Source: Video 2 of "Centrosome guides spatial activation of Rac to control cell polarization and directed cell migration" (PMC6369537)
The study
The authors use human retinal pigment epithelial (RPE) cells lacking p53, with or without a further CRISPR/Cas9 knockout of SAS6 or STIL (proteins needed for centriole duplication), to ask how the centrosome relates to microtubules, focal adhesions and directed cell migration.

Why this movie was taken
It is one of three matching movies (p53-/- control, p53-/-SAS6-/-, p53-/-STIL-/-) used to track microtubule growth. By file number and caption this is the p53-/-SAS6-/- cell; no genotype is printed in the frames. Cells expressing GFP-EB3, which labels the growing plus tips of microtubules, were plated on fibronectin-coated coverslips and imaged live by spinning disk confocal with a 100x objective. Single panel, one cell, apparently shown in inverted grey, so darker means more GFP-EB3. 61 frames, 2 s apart, about 2 min; the printed clock (apparently min:s) runs from 00:00 to 02:01. No scale bar in the frames shown.

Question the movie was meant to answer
How do growing microtubule plus ends behave in a cell without SAS6: where do they appear, in which directions, how fast and for how long do they grow?

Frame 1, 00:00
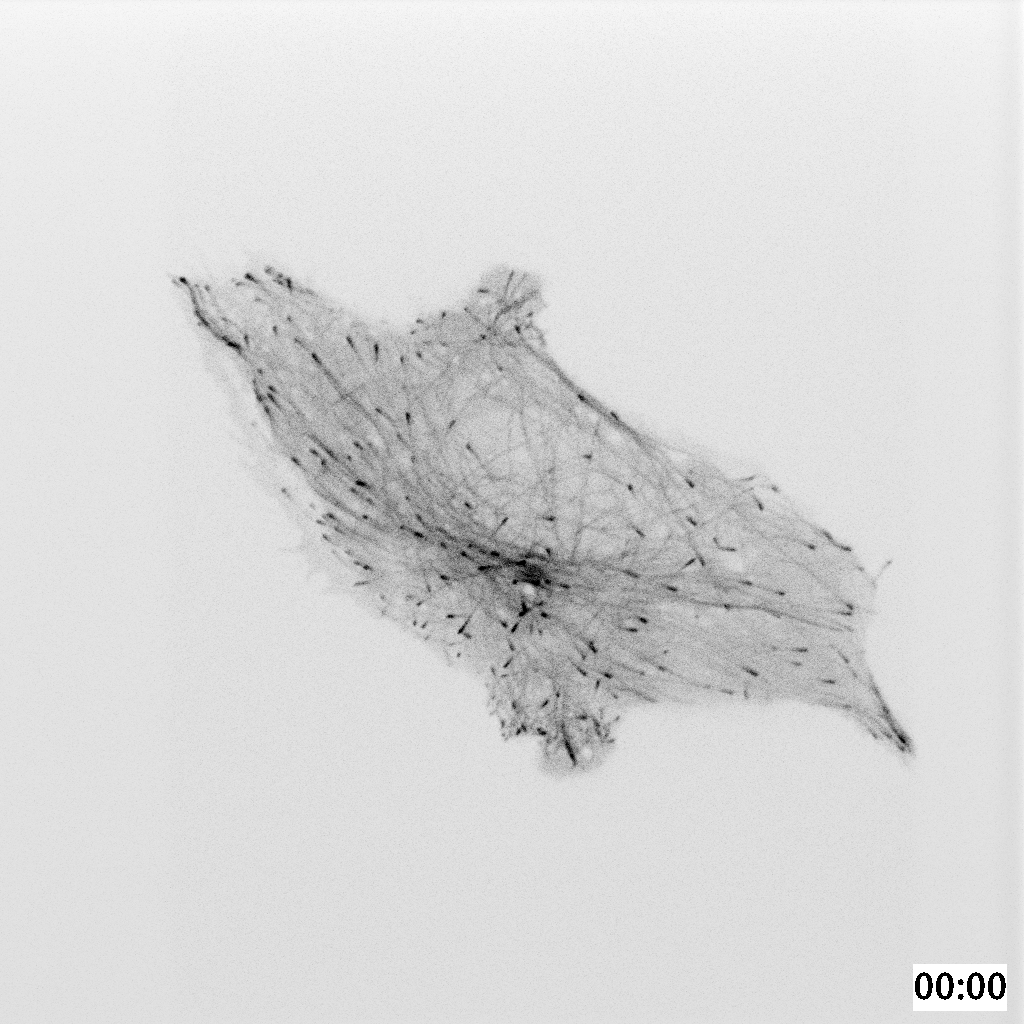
This migratory epithelial cell runs on a microtubule network that keeps rebuilding itself: tubulin adds to plus ends, and EB3 binds the newly added stretch behind each growing tip, then leaves as that lattice matures. GFP-EB3 therefore reports which ends are growing, as short comets with a tapering tail, while its faint lattice binding reveals the older microtubules. In RPE cells with centrioles, the centrosome nucleates and anchors many minus ends, giving a largely radial array. Without SAS6, centrioles cannot duplicate and are lost over divisions, so microtubules must start elsewhere; the Golgi is a known alternative. The movie asks where growth then begins, and how it is directed and sustained.

At the start, the cell is growing many microtubules at once, with comets throughout the cytoplasm and crowded in the tapered ends and small ruffled protrusions. The array is not disordered: bundles run along the long axis, and filaments curve across the paler, probably nuclear region. Many converge on a dense focus beside it, with comets clustered around. If the genotype is as captioned, this focus is probably an acentriolar organizing site, perhaps Golgi or clustered pericentriolar material, but EB3 alone cannot identify it, and one frame cannot show whether comets emerge there or merely pass through.

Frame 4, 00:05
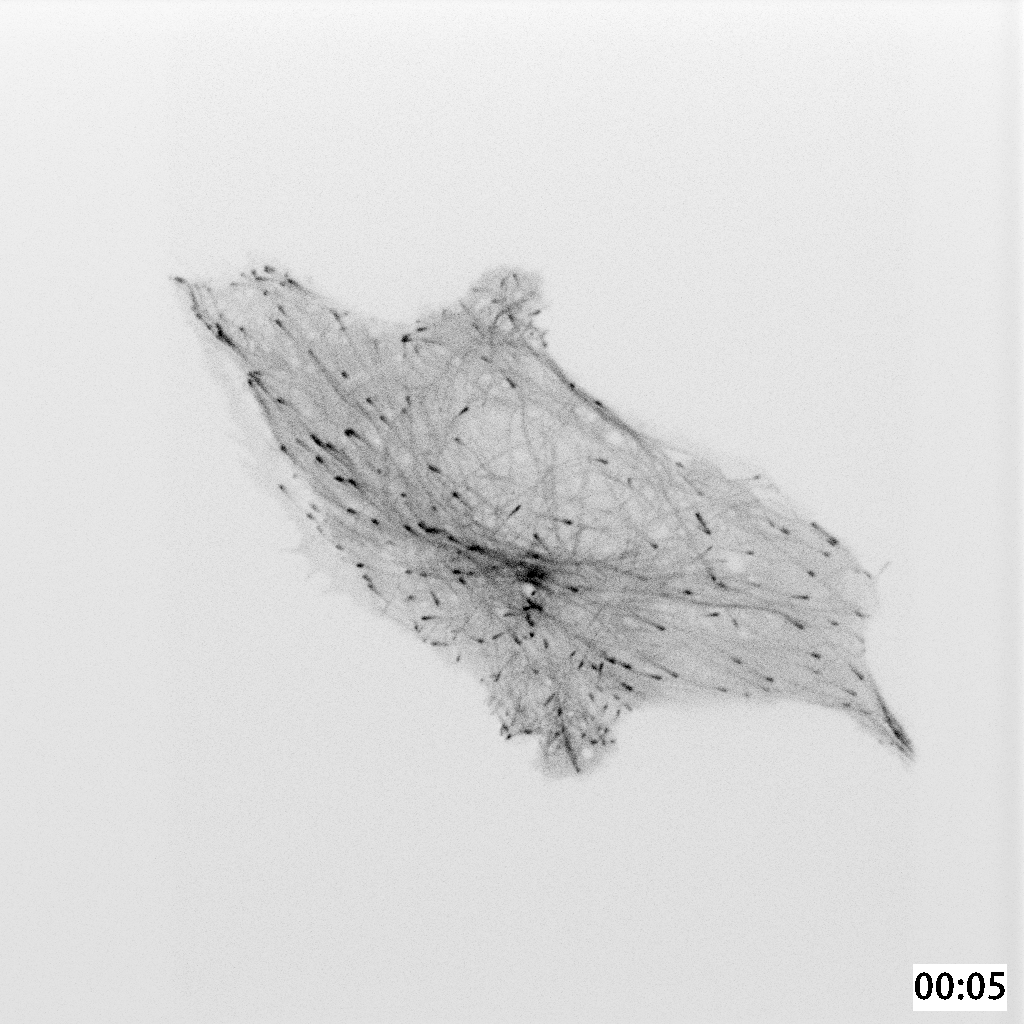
Plus ends keep elongating, mostly away from the perinuclear region and along tracks already laid down by older microtubules. On the long side of the cell, EB3 comets advance toward the tapered end with their tails trailing back toward the nucleus; on the opposite side, others run outward below the focus. Comets advance within seconds while the cell outline barely changes, so the network is remodelling far faster than the cell moves.

The dense focus stays put as comets around it change position, which argues against a chance pile-up of passing tips. A smaller cluster just beyond the adjacent pale vesicle-like spot also persists. Both fit stable sites of microtubule nucleation or anchoring, though no comet can be followed unambiguously from birth there.

Several comets converge at one point on the lateral margin and at a concave edge. Microtubules there are probably guided along shared bundles or captured at the cortex, perhaps near adhesions, which are not labelled.

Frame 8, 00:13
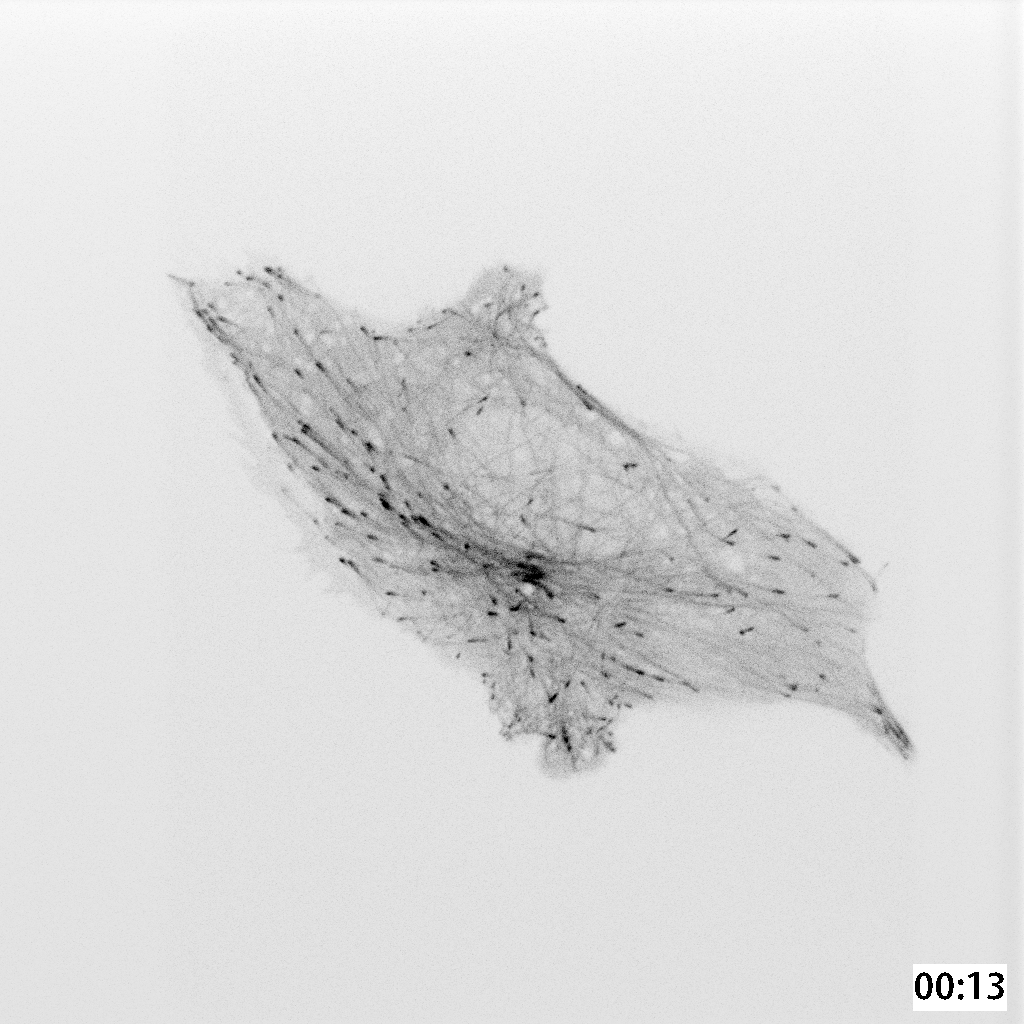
The cell keeps feeding new plus-end growth into its long side: EB3 comets follow one another along the curved bundle leading from the perinuclear focus, then fan out toward the tapered end. Different ends repeatedly occupy the same path, as expected if microtubules grow along shared tracks.

The focus holds its place and now shows several short streaks at its border. That strengthens the case for a lasting organizing site, although births within it remain unresolved. The smaller cluster beyond the vesicle-like spot has loosened into separate comets, so, contrary to my earlier note, it was probably a passing group of tips.

At the concave edge, two comets glide along the marginal bundle from opposite directions and pass each other around 00:09-00:11, one heading for the upper protrusion and the other away from it. Ends there are guided rather than captured, and the bundle already holds microtubules of opposite polarity. In the lower protrusion, a comet reaches the outermost edge and disappears, meaning EB3 was lost. That microtubule probably paused or began shrinking, but EB3 cannot distinguish these.

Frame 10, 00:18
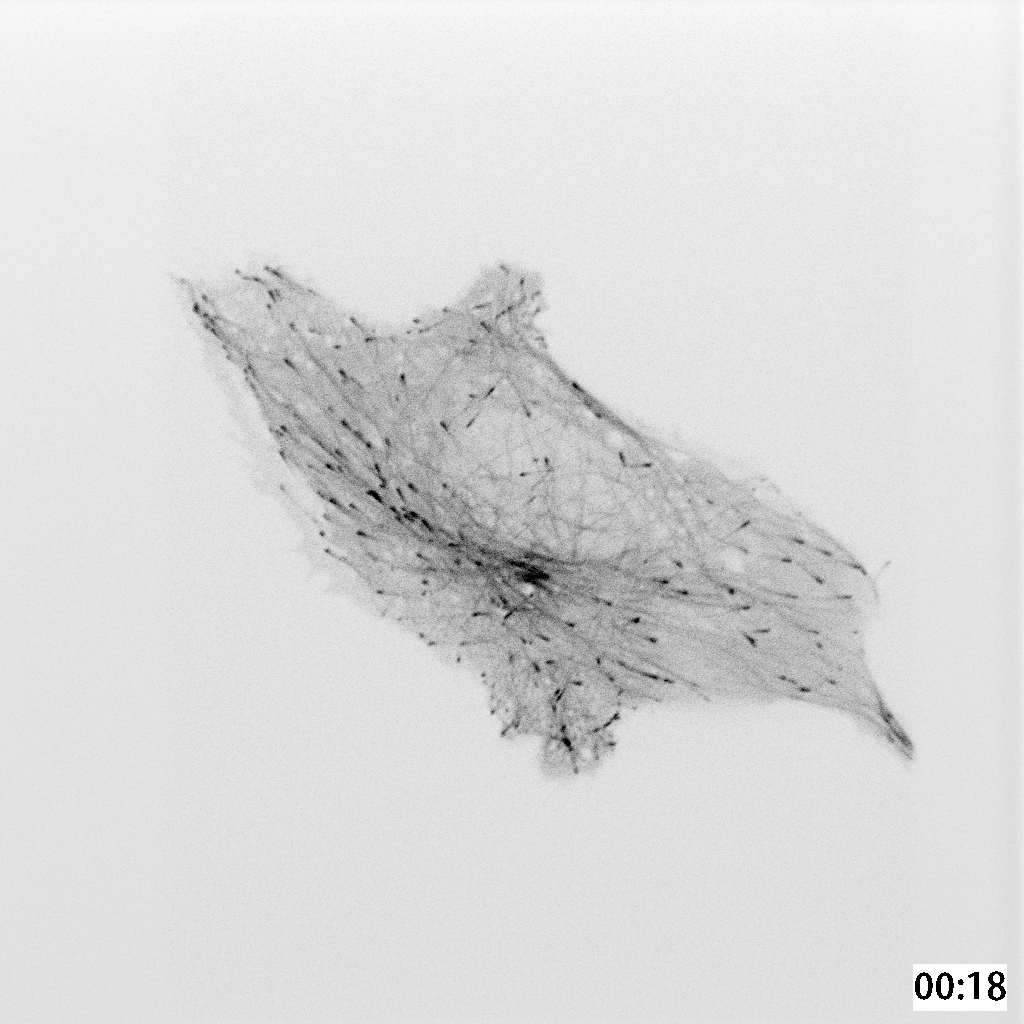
Plus ends over the nuclear region grow in many directions and cross one another, so growth there is not aligned with the main tracks. On the flank toward the concave edge, two EB3 comets now draw apart, but each can be followed from the start of the movie on its own course until they met around 00:11. They are independent microtubules that crossed, not a pair born together. On the flank toward the long side, one comet has been growing toward the upper protrusion since the start, while another first becomes distinct at 00:13 in its trail and grows the opposite way along the same line. Only this second end is a candidate for growth starting away from the focus, by nucleation or by rescue of an existing microtubule; an end entering the focal plane would look similar.

Most growth still follows the polarised tracks: comets stream along the long side, while others advance toward the opposite end. The focus remains in place. Comets briefly crowd just beyond the adjacent vesicle-like spot and then spread, so renewed growth or repeated traffic occurs there without a fixed cluster. The cell outline hardly changes, consistent with ongoing microtubule turnover inside a nearly stationary cell.

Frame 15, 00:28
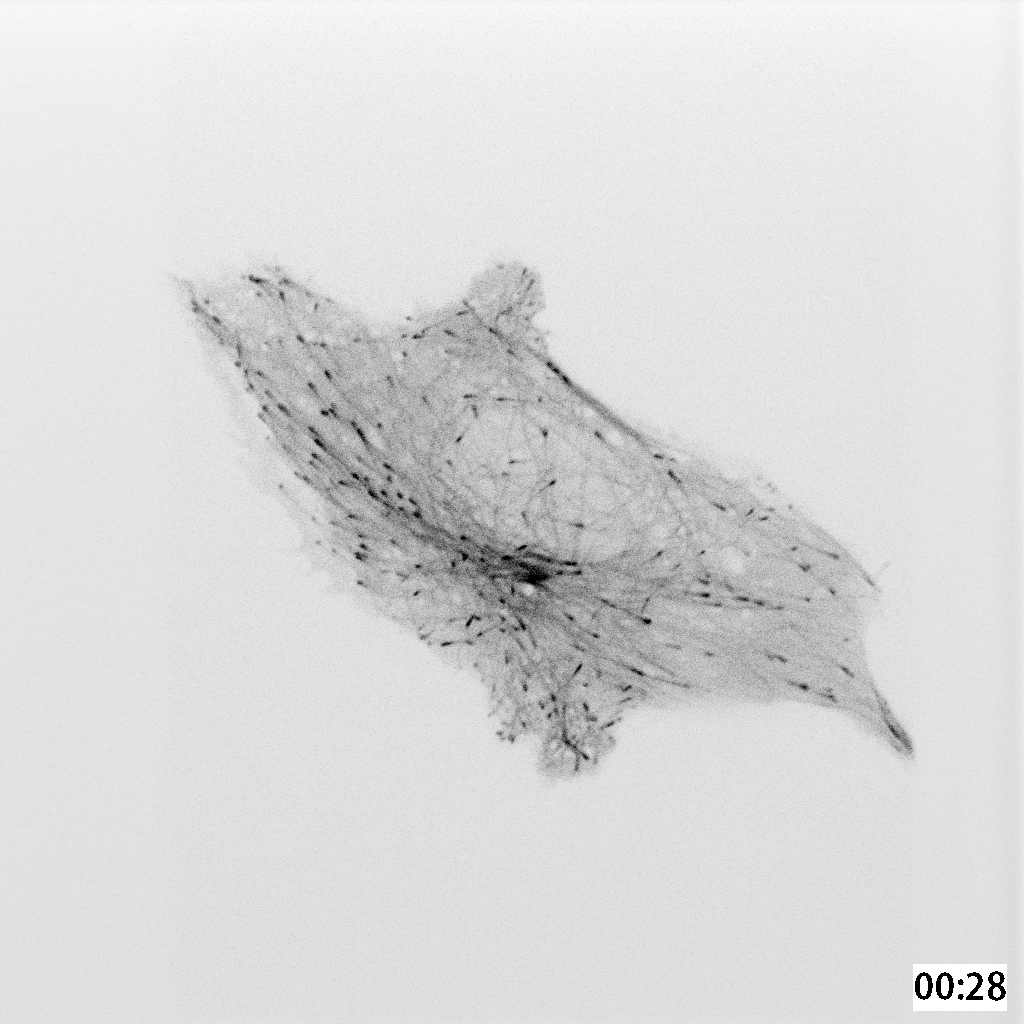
The organising region beside the nucleus keeps supplying growth in several directions. EB3 comets that gathered just beyond the vesicle-like spot have spread into a fan, some advancing toward the adjacent lateral margin and others into the small protrusion below. With successive groups now leaving this area, local nucleation or regrowth becomes more plausible, although microtubules rooted in the dense focus and passing through would give the same picture. At the focus itself, short parallel streaks now reach out along its nuclear side toward the opposite end of the cell, so outgrowth is not confined to the long side, where comets still follow one another.

At the concave edge, the comet heading for the upper protrusion advances along the margin, on a track that runs back almost unbroken to the start of the movie. That microtubule has therefore grown for about 28 seconds, probably guided by its bundle. Over the nuclear region, scattered comets still head in different directions, suggesting that fewer shared tracks align growth there.

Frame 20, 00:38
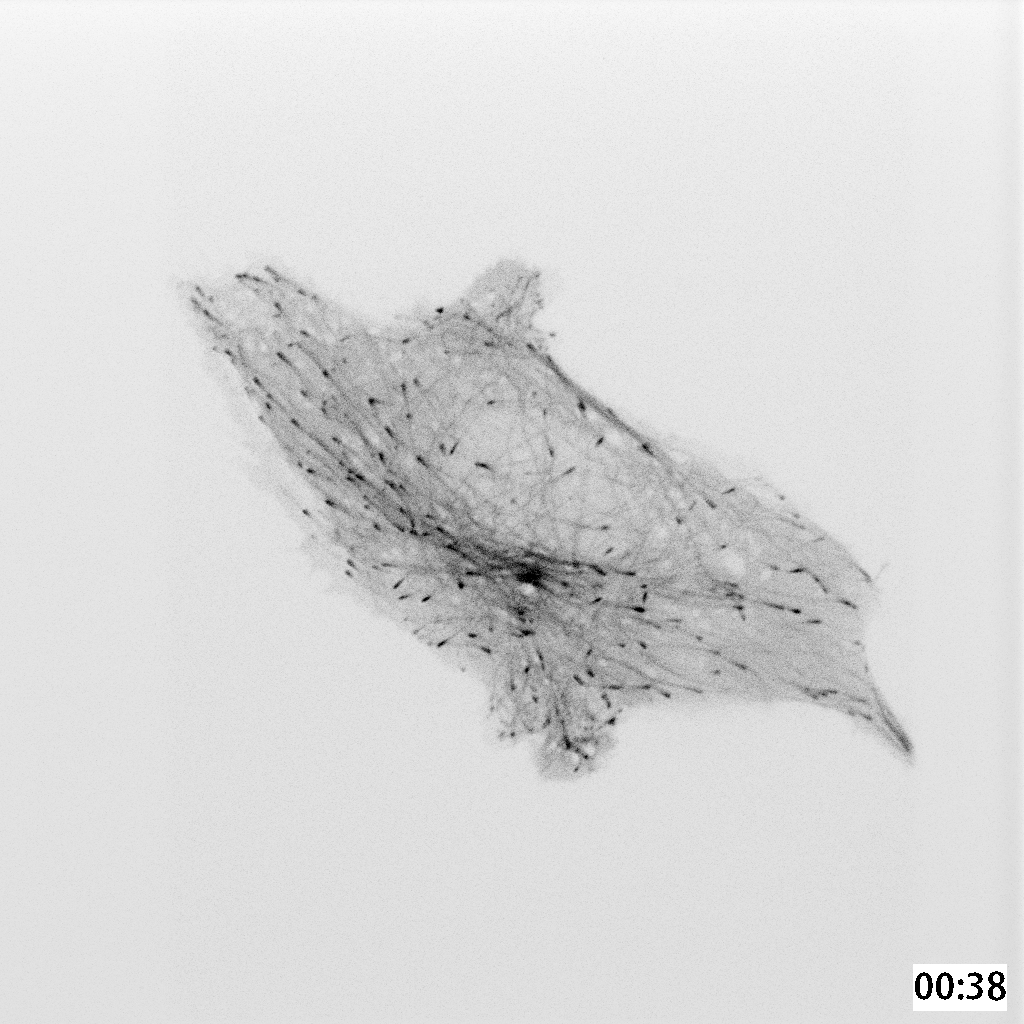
The region around the focus sends out another spread of growth, this time mainly toward the opposite end of the cell, where EB3 comet signal near the focus rises by about 70% between 00:26 and 00:36. The short streaks on its nuclear side lengthen outward from its very border, and by now several comets form a loose arc beyond them, most pointing away, though one lies crosswise. A shared distance from the focus would fit microtubules that started there at similar times, although converging tracks could also gather the tips. The focus stays fixed and its core is denser than at the start, which strengthens its case as a lasting organising site.

The long side is not starved meanwhile: comets leave the focus area along its bundle at least as densely as 10 seconds earlier. The burst toward the opposite end therefore adds to a steady supply rather than diverting it.

Over the nuclear region, two comets grow steadily apart on different courses, one toward the long side. They were already separate when first seen, so they show that growth here is less aligned but not that it began locally.

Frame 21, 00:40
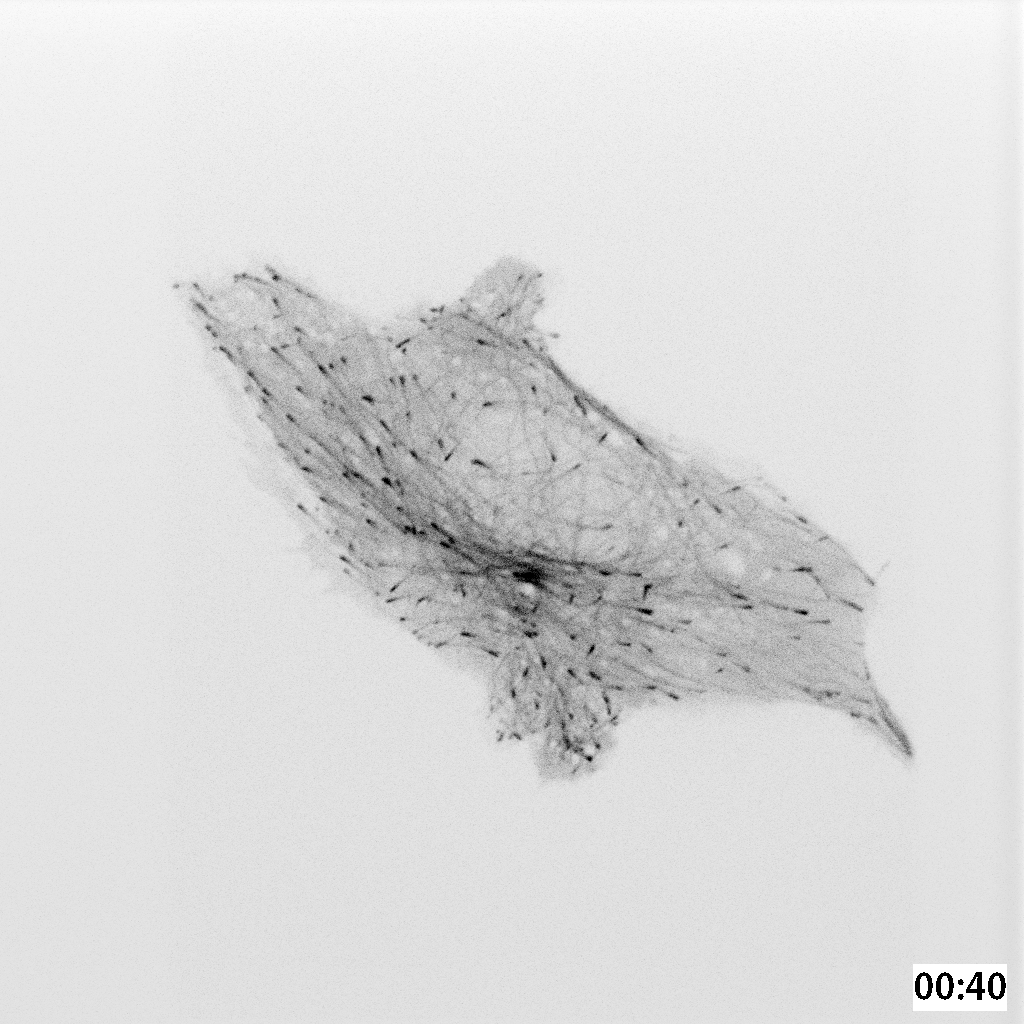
Over two seconds the microtubules simply keep elongating: most EB3 comets advance by about their own length or less, so neighbouring ends can be followed individually. The outgrowth beyond the focus continues, with arc comets edging farther toward the opposite end. The crosswise comet among them shifts toward the nucleus rather than outward, so the arc is not a single radial burst from the focus. That microtubule was probably deflected by its neighbours or began elsewhere.

The fan of comets near the lateral margin moves closer to the edge, while comets over the nuclear region continue on separate courses, several in nearly straight steps. Individual ends therefore hold their direction even where the array as a whole is poorly aligned. At the concave edge, comets still travel along the bundle toward the upper protrusion. The focus is unchanged, and births there remain unresolved.

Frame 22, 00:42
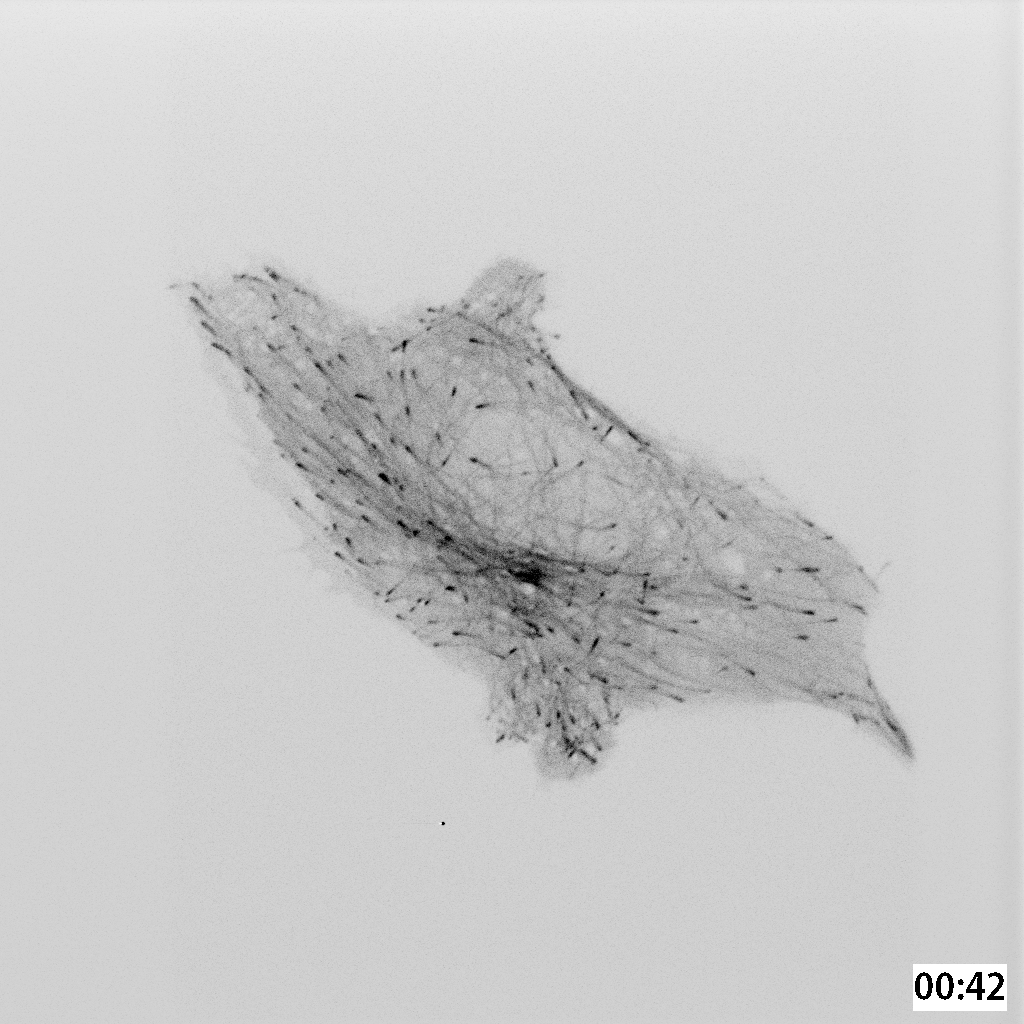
The microtubules hold their courses for another two seconds, and most EB3 comets grow outward as before, on the long side and toward the opposite end. A minority grow against this flow. The crosswise comet beyond the focus keeps edging toward the nucleus, and a second tip, between the focus and the small lower protrusion, also advances inward. These ends may come from microtubules that turned or began near the periphery, but their minus ends are unseen.

Beyond the vesicle-like spot, the crowded tips begin to resolve into short streaks pointing toward the opposite end. This is another release of growth from that area, though still not a visible birth.

At the concave edge, one comet points across the marginal bundle and grows toward the edge, so bundles do not capture every end there. Over the nuclear region, neighbouring tips keep diverging. The focus and cell outline hold steady; the overall darkening extends outside the cell, so it does not indicate more EB3 binding.

